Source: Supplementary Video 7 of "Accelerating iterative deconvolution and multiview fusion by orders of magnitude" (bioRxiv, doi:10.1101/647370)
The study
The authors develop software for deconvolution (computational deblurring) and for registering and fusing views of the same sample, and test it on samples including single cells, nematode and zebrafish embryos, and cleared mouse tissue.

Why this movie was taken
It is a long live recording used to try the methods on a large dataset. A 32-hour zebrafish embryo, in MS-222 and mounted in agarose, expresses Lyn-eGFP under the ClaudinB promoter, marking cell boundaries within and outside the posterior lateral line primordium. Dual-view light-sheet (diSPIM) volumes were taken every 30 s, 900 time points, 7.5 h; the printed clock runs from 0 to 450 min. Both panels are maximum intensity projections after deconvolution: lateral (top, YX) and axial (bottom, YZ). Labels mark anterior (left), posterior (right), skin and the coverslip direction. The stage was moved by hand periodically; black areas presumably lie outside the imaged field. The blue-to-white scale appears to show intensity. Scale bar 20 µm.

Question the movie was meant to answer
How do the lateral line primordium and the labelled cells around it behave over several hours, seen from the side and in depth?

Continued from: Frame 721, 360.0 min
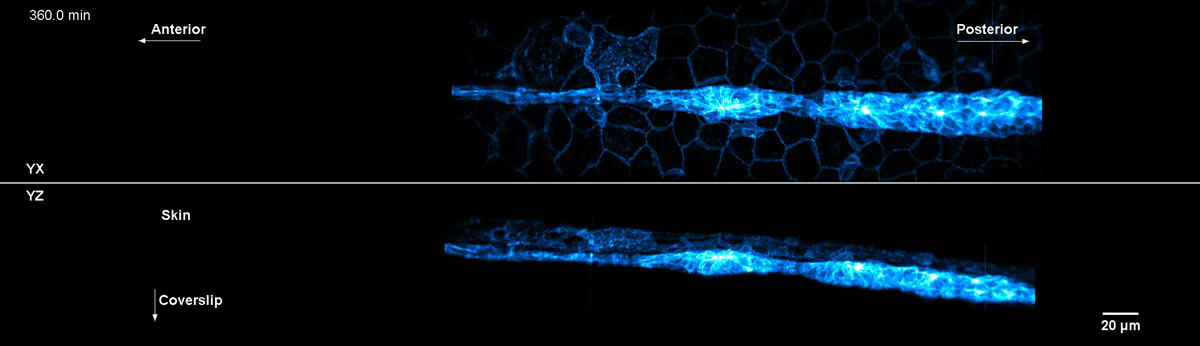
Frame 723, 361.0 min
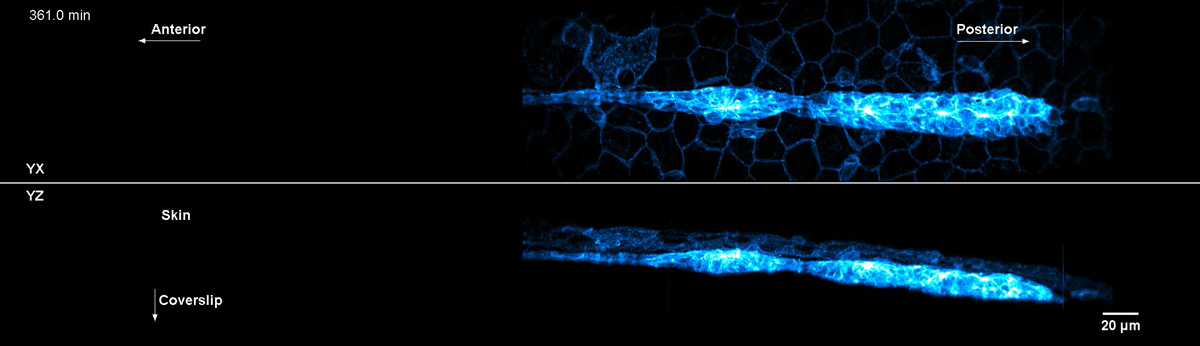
The primordium's organisation is unchanged in this minute, as expected at about 1 µm/min. The rear rosette keeps its apical focus and spindle-shaped dome, and the slender neck still joins it to the main body in both views, so its shedding is neither complete nor reversed. Trailing cells also remain linked behind it until the shifted field cuts off their strand.

The stage move brings the leaders back into view. They form a compact front of rounded, closely packed outlines that narrows over the last few cells and, in depth, tapers away from the skin. The tissue losing its rear rosette therefore still has a sizeable population of leaders, roughly 100 µm ahead of the middle focus, probably enough to keep supplying new rosettes. The crisper outlines are not evidence of remodelling.

A small, weakly labelled cell lies just ahead of the tip. Signal ahead in depth is mainly at skin level, so it is probably another angular skin cell, possibly an ionocyte, not a detached leader.

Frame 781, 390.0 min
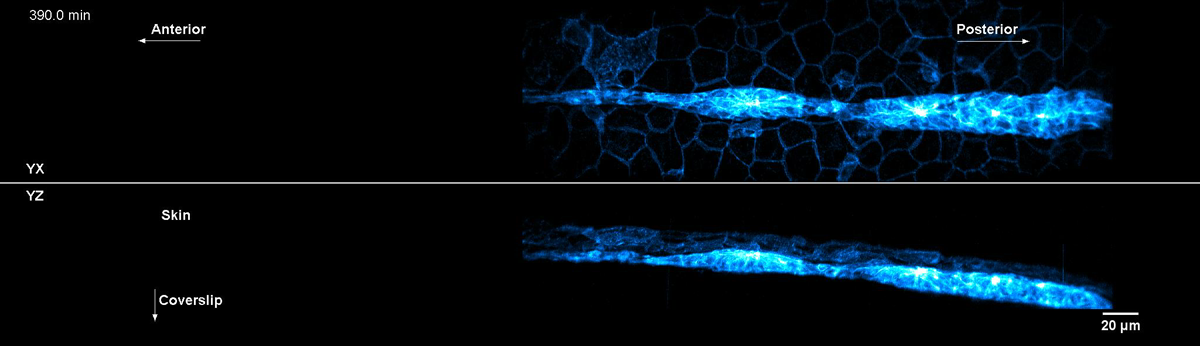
The primordium keeps separating from its rear rosette without yet releasing it. That rosette advances only about 14 µm (0.5 µm/min), while the middle and newest foci each gain roughly 30 µm, so the rear-to-middle gap grows from about 77 to 93 µm. The neck stretches into a dim, slender bridge with small individual outlines in depth, perhaps cells destined for the interneuromast chain. The rear rosette is not slowing further, so its cells are probably still weakly motile or towed through adhesion.

Ahead, the fourth focus moves with the front and gathers from a streaky midline seam into a compact spot, now about 25 µm ahead of the newest rosette. This strengthens the case for another apical centre forming among former leaders. The tip gains at least 27 µm before reaching the field edge, where its streaky taper is unreliable evidence of leader elongation.

The small cell ahead stays put until the tip overtakes it, confirming that it was not a leader moving with the tissue.

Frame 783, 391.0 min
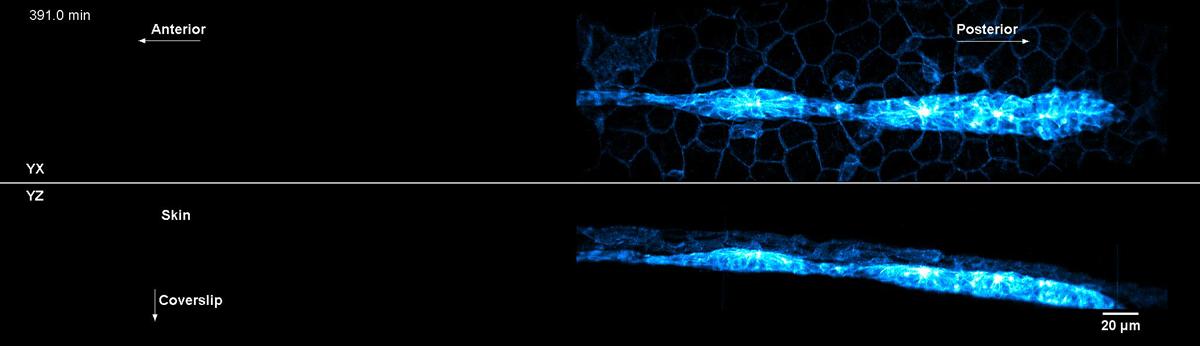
The primordium's organisation is unchanged over this minute, as expected at about 1 µm/min. The rear rosette and the apical foci ahead of it hold position to within measurement error, and the dim, slender neck still spans the gap in both views, so release is neither complete nor reversed. Paired trailing strands still run back from the rear rosette until the shifted field cuts them off.

The stage move uncovers the tip. Leader cells appear as rounded, lobed outlines that narrow to a blunt point and taper away from the skin in depth, so the previous streakiness came from the field edge, although the front does narrow. The tip lies roughly 110 µm ahead of the middle focus, close to the 100 µm or so at 361 min. The front portion has therefore kept about the same length while the rear rosette lagged, suggesting that most stretching is concentrated in the neck.

Ahead, faint skin outlines again cover no strongly labelled strand.

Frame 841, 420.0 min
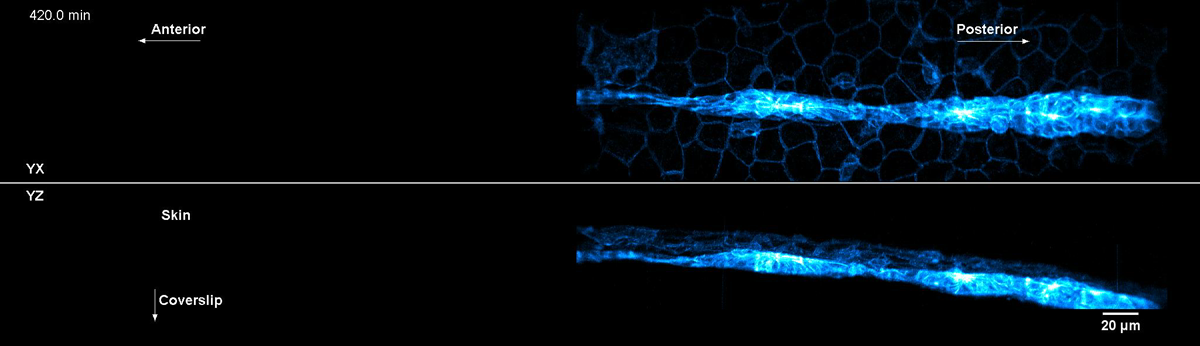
The rear rosette is now slowing toward deposition. It advances only about 8 µm (0.3 µm/min, down from 0.5) past stationary skin cells, so my remark at 390 min that it was no longer slowing held only briefly. The first proto-neuromast slowed similarly, consistent with its cells losing chemokine-driven traction. The gap to the middle focus widens from about 93 to 109 µm, yet a slender bridge persists, and trailing cells behind the rosette are drawn into finer strands.

The middle rosette may be next. It gains roughly 22 µm while the newest and fourth foci gain about 30 µm. Its spacing from the newest grows from about 41 to 49 µm, and a shallow dip in depth separates the two. The front pair keeps its 23-25 µm spacing, and the leaders continue until they reach the field edge.

A flank cell between the middle and newest foci rounds into a distinct sphere that travels with the tissue. It is probably entering mitosis, although no division is visible.

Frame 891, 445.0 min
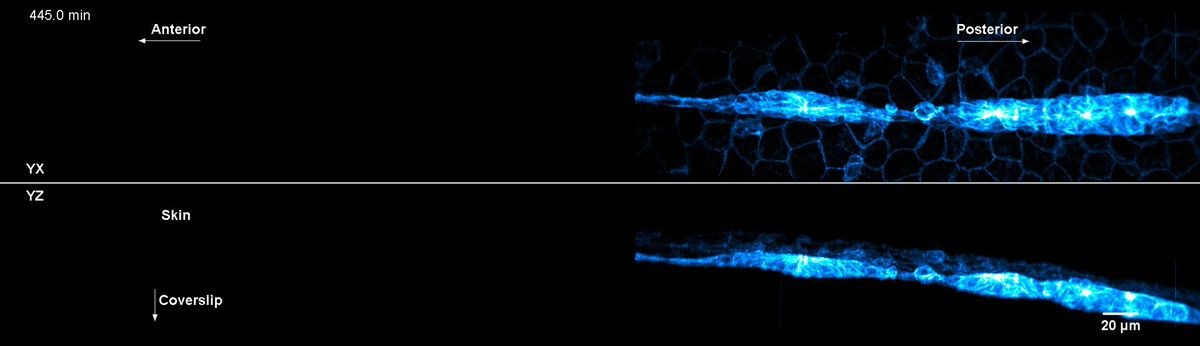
The primordium is still advancing, but more slowly: the newest and fourth foci gain only about 15 µm in 25 min (roughly 0.6 µm/min) past stationary skin cells. The tip shows a similar pace before reaching the field edge, even while leaders extend a dim, pointed front, so protrusion alone does not set speed. The rear rosette still creeps forward, but with the front slower the gap to the middle rosette shows no clear further growth. Deposition is therefore unfinished.

The rounded flank cell between the middle and newest foci divides. At about 423 min it splits into two smaller rounded daughters, which lose their sharp outlines in the flank over the next few minutes, confirming that its earlier rounding was mitotic. A cell in the slender bridge then rounds up from about 435 min into a hollow sphere, visible in both views, and holds position as the main body pulls away. Mitotic rounding of a prospective interneuromast cell is most likely, although a dying cell could look similar; this one has not divided by 445 min.

The fourth focus condenses into a bright star about 25 µm ahead of the newest, strengthening the evidence for apical constriction among former leaders. My assumption at 420 min that the middle rosette might be next is not supported here, since it nearly keeps pace with the newest.

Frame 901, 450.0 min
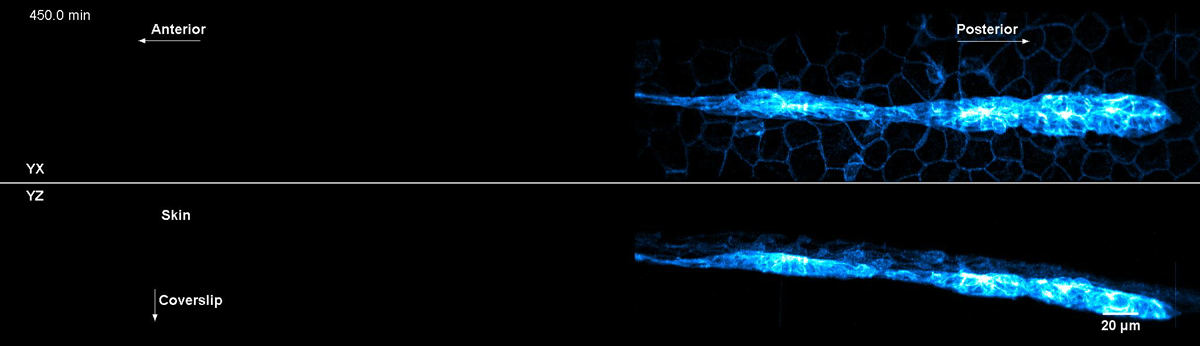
The primordium shows nothing new after 445 min, because the last five minutes repeat the images from 421 to 425 min. The foci seem to jump about 15 µm anteriorly while skin vertices stay in register, the bridge loses its rounded cell and thickens, the fourth focus turns streaky and the flank cell divides a second time. All of these match the earlier images, so they are a replay and not a retraction of the tissue.

The crawling that follows, with the tip gaining a few micrometres and leaders extending a thin, dim wedge, therefore belongs to the earlier period and adds no new measure of pace or protrusion.

The last real view of the system is at 445 min: leaders, rosettes and the lagging rear rosette are still joined by the bridge, with one bridge cell rounded and its fate unknown. Deposition is well advanced, but separation is never seen.

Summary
The posterior lateral line primordium crawls beneath the skin as a cohesive tissue, organising former leaders into rosettes while rear clusters lag behind. In other work, a self-generated Cxcl12a gradient guides it, Wnt maintains leaders and FGF drives rosette assembly; this movie reports only membranes. From 0 to 440 min the tip advanced about 455 µm, near 1 µm/min, past largely stationary skin cells, with slowing around 120-177 min, when the rear rosette closed up on the middle one, and again after about 420 min. A first proto-neuromast slowed from about 0.6 to 0.3 µm/min by 177 min and trailed on a lengthening neck before leaving the field. Three apical foci persisted in the main body; the front one spread into a seam and re-tightened at 180-240 min, and a fourth formed ahead of it after about 330 min. The next rear rosette began to lag near 270 min, paused in separating, then drew away from about 300 min; its gap to the middle rosette grew from roughly 34 µm (177 min) to 105 µm (420 min), yet a cellular bridge persisted. Flank cells divided at about 11, 93 and 423 min without halting migration. The images after 445 min repeat those from 421-425 min, so the record effectively ends at 445 min.

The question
The movie answers partly. Migration is clear: the tip moves steadily posteriorly between 0, 177, 299, 361 and 440 min while skin vertices stay put. Both views show rosette apices facing the skin (177 and 299 min) and the rear rosette becoming a separate dome behind a thinning neck (361 and 445 min). Skin cells mostly keep their shape as the primordium passes, with slight shifting of a possible ionocyte. The skin near the front rises at most about a micrometre more than elsewhere, so any lifting is small, although other work reports upward displacement [PMC7688310]. A small motile cell beside the primordium, identified by the authors as an immune cell, moves anteriorly as the primordium passes. Completed deposition is never seen, because clusters still creep or leave the field. Guidance and signalling are not labelled, and edge dimming limits conclusions about leader protrusions.

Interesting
First, a fourth apical centre appears among former leaders (331-390 min) while the rear rosette separates. Renewal may be coupled to shedding, or both may simply run on independent schedules. The timing is fairly secure; coupling is a guess. Laser-cutting the neck, or briefly inhibiting FGF receptors, while tracking ZO-1 apices would test it.

Second, three flank cells round up and split into two, and a bridge cell rounds from about 435 min. The bridge cell's fate is unknown, since it is still undivided at 445 min and dying cells also round. Division in the bridge could help supply interneuromast cells as it stretches. Histone and caspase reporters, or blocking division, would distinguish these.

Third, the small motile cell lay just ahead of and beside the tip at 60 min, moved roughly 25 µm anteriorly and sideways by 117 min, then returned to the flank by 177 min. It may be patrolling the space beside the primordium, or may simply be pushed aside by it. The return favours active movement, but this is a guess. Macrophage and neutrophil reporters, with and without the primordium, would test it.

